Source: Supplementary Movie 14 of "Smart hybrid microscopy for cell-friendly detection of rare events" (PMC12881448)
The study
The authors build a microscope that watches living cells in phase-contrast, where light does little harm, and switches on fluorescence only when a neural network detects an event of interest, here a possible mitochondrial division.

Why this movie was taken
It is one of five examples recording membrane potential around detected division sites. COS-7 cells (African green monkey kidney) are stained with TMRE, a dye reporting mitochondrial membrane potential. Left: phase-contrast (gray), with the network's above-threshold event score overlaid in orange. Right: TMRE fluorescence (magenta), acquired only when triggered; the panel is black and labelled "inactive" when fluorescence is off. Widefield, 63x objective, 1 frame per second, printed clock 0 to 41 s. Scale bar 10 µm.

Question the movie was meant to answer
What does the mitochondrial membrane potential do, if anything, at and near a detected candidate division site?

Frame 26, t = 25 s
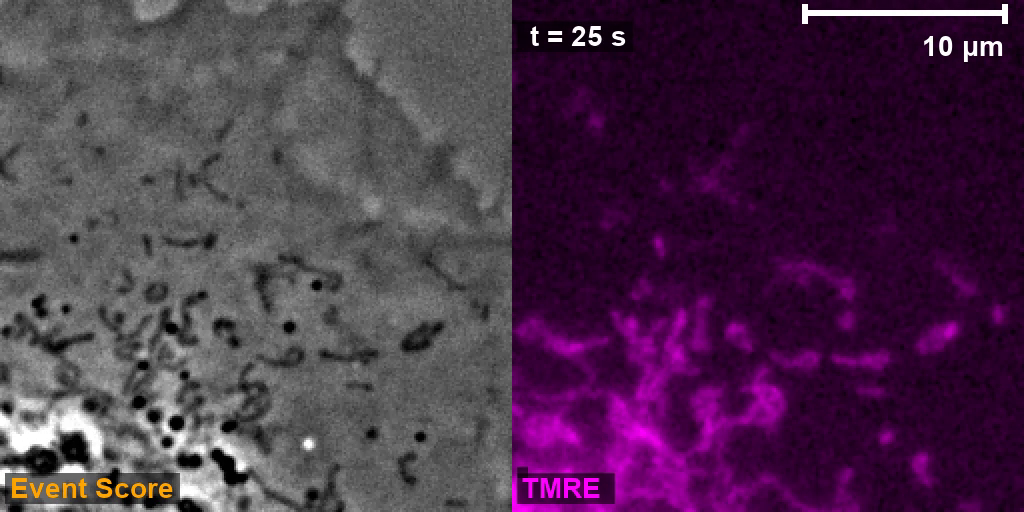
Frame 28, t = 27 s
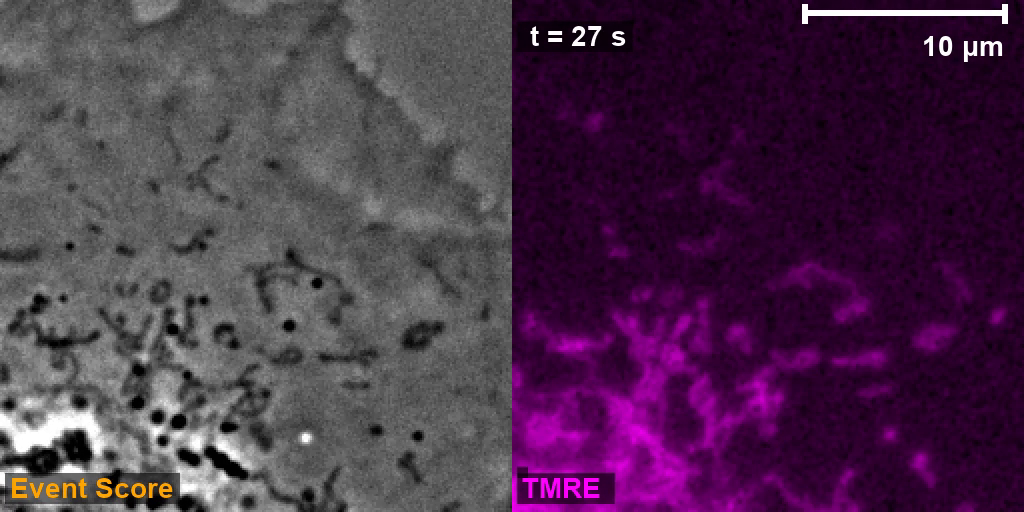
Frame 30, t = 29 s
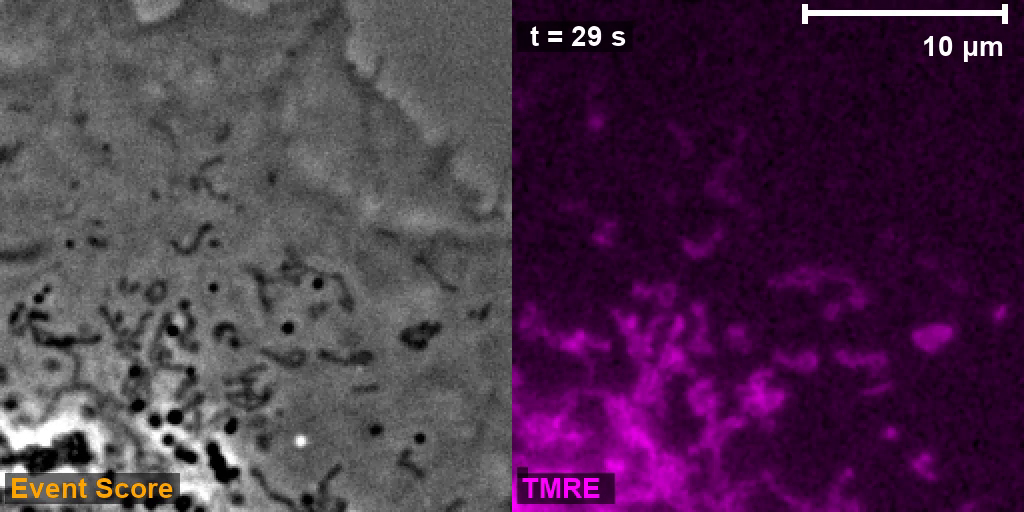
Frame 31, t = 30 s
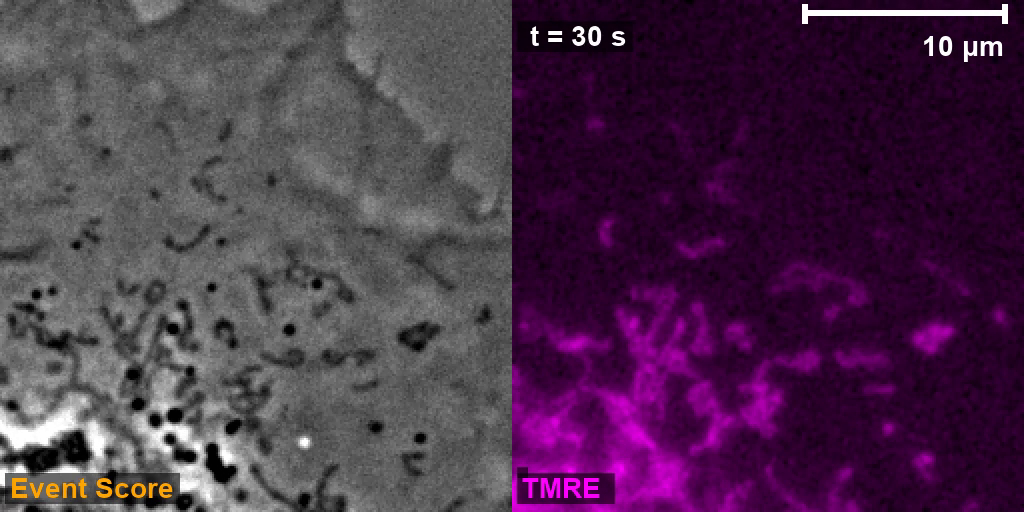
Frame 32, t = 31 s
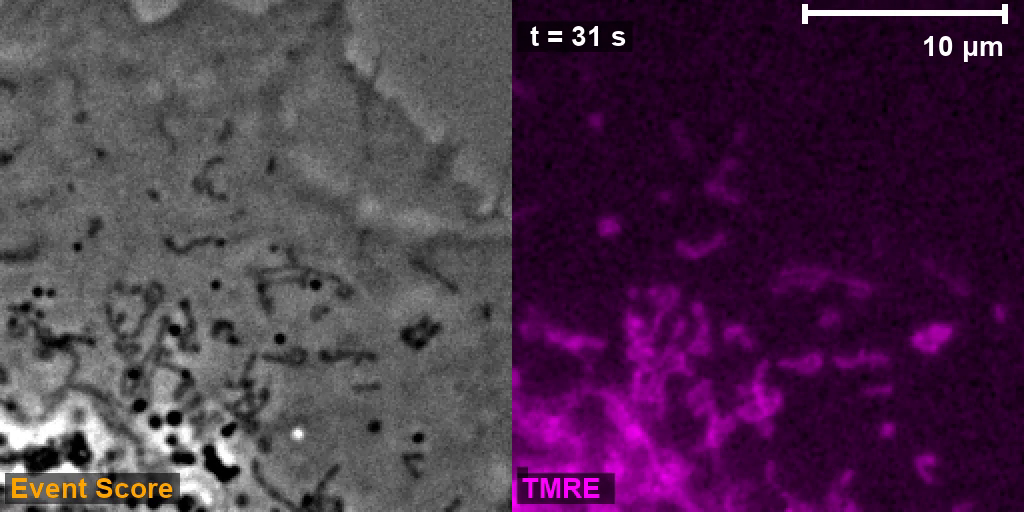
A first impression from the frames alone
Distant, unconnected mitochondria depolarise within the same one to two seconds and recover together. Seen: TMRE fills the arm at 24 s, is near background at 25-26 s, returns faintly at 27 s and is clear from 29 to 33 s, while its phase-contrast tubule stays sharp. The compact mitochondrion dims over 25-27 s and recovers over 28-33 s. Most neighbours hold their dye, and no visible tubule joins the two. Established: single mitochondria can depolarise transiently, and illumination of a potential dye can provoke this. Inference: the coincidence suggests a shared trigger (light dose, calcium, redox signal) acting on susceptible mitochondria. Chance overlap of independent flickers is not excluded, since a third mitochondrion dipped alone at 19 s. This matters because the arm's dip would otherwise be credited to fission.

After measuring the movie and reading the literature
Distant mitochondria briefly lose voltage dye almost together
In one monkey kidney cell, a freshly divided piece of mitochondrion and a separate mitochondrion 12 micrometres away both began to lose a voltage-reporting dye within the same second and regained it at different speeds; whether this was chance or a shared trigger cannot be decided from this movie.

What would decide the cause could not be run here: a flicker rate from many cells, lamp-on controls without division, and a calcium or redox sensor. So the timing is measured and the cause is open.

A mitochondrion in a thin part of a COS-7 cell divides at about 17 s, just after the fluorescence lamp comes on at 16 s. The freed arm keeps its TMRE for about seven seconds. Between 24 and 25 s it goes dark while its phase-contrast outline persists, and it then refills. A compact mitochondrion 12 µm away, with no visible tubule between, begins to fade in the same second. Of 14 mitochondria or branches tracked in this one cell, these two dip securely from that interval, by 87% and about 50%; a small ring near the nucleus probably makes a third. Background, display scaling and sharpness show no step at 25 s. The first reader's observation is real.

'Together' needs trimming. The compact mitochondrion falls in two steps, body at 25 s and tip at 26 s, and half recovers by 30 s, three seconds after the arm.

Does this need a common cause? With three secure onsets (arm, compact, and a Y-shaped mitochondrion dipping alone at 19-20 s), chance puts two in the same second 17% of the time. If the ring is genuine, three together has a chance probability of about 1.4%, rising to 3-6% if more flickers are counted. That goes against pure coincidence, but the second was chosen after looking, the ring is uncertain, and several other traces are noisy. Four of four sister movies showed no second example, though the detector was weak. I lean to independent flickers (55%) over a shared trigger (30%). Light on the dye can induce flickers in myotubes, typically within 20 s of starting; here that is inference.

The paper prints half of this. Supplementary Fig. 9b outlines the arm losing its dye and shows it back later; its crop leaves out the compact mitochondrion. The text calls such flickers associated with constriction or division sites, with 4 of 20 divisions showing significant fluctuations. The nearest paper opened reports light-driven synchronous domains in myotubes. Others opened describe asynchronous flashes coupling only between touching mitochondria and constriction-linked, unsynchronised depolarisations. What is left as new is one instance in visibly separate mitochondria of one cell.

The useful lesson is a caution about one event: seven seconds after division, with a distant mitochondrion dipping in the same second, this arm's dip cannot be credited to fission from this movie alone, nor can fission be excluded.

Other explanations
1. Shared cytosolic trigger (calcium, redox, or light dose crossing a threshold), about 30%. For: the same interval in 2 secure objects, 3 with the ring, 3 and 12 µm from the arm; the trio statistics. Against: 11 of 14 tracked objects have no such sharp dip then, including some lying between; Y flickers at another time; no repeat in 4 movies (weak). Untested, no sensor.
2. Hidden electrical connection of arm and compact mitochondrion, about 3%. No tubule visible in phase; intervening mitochondria stay bright.
3. Imaging artefact (defocus, scaling, motion), about 3% for arm and compact, higher for the ring. Phase sharpness, background and neighbours are unchanged; no potential-independent matrix marker was available.
4. The arm's dip is a late effect of its fission and the compact dip is unrelated, about 5%. The arm kept its dye about 7 s after separation. Not excluded.
About 4% is left for other causes.

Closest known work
Nearest opened: PMC4244163 (opened in passages): light on TMRM induces reversible voltage flickering in mouse myotubes, with synchronous change inside 'flickering domains', read as several synchronised mitochondria or a connected subnetwork. Left as new here: one instance of near-simultaneous onset in visibly separate mitochondria 12 µm apart in a COS-7 cell, cause unknown.
PMC12881448 (source, opened): same movie, same arm dip; not the distant one.
PMC3981180 (opened in passages): HeLa pH flashes with TMRM dips, 'spontaneous and asynchronous', coupling only to contiguous mitochondria; it cites synchronised fluctuations in cardiac myocytes (Aon 2003, not opened).
PMC5472732 (opened in passages): inner-compartment constrictions with transient depolarisation before division, unsynchronised between mitochondria.
PMC2813265 and PMC7519669 (abstracts only): models of redox-coupled synchrony in dense heart networks.
PMC3228761 (abstract only): individual astrocyte mitochondria change potential without altering neighbours.

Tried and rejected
- Focus, display scaling, stage shift as the cause: rejected (a check failed and was rerun as 7).
- Motion-tolerant drop detector across five movies (a check stopped after the first movie; rerun as 27): finds arm and compact, but its other hits, here and elsewhere, are mostly moving objects, so it gives no rate.
- Movie 12 frame by frame: a small tip piece fades gradually from about 20 s, no distant partner seen.
- Diagonal mitochondrion as a secure later onset: dropped, as its mask trace does not support it.
- Branch leg as a further dip: rejected, dim throughout (9-17 units) while dark in phase.
- Chance test: pair unremarkable, trio unlikely to marginal (0.014-0.06), all post hoc.
- Literature searches found no closer case.

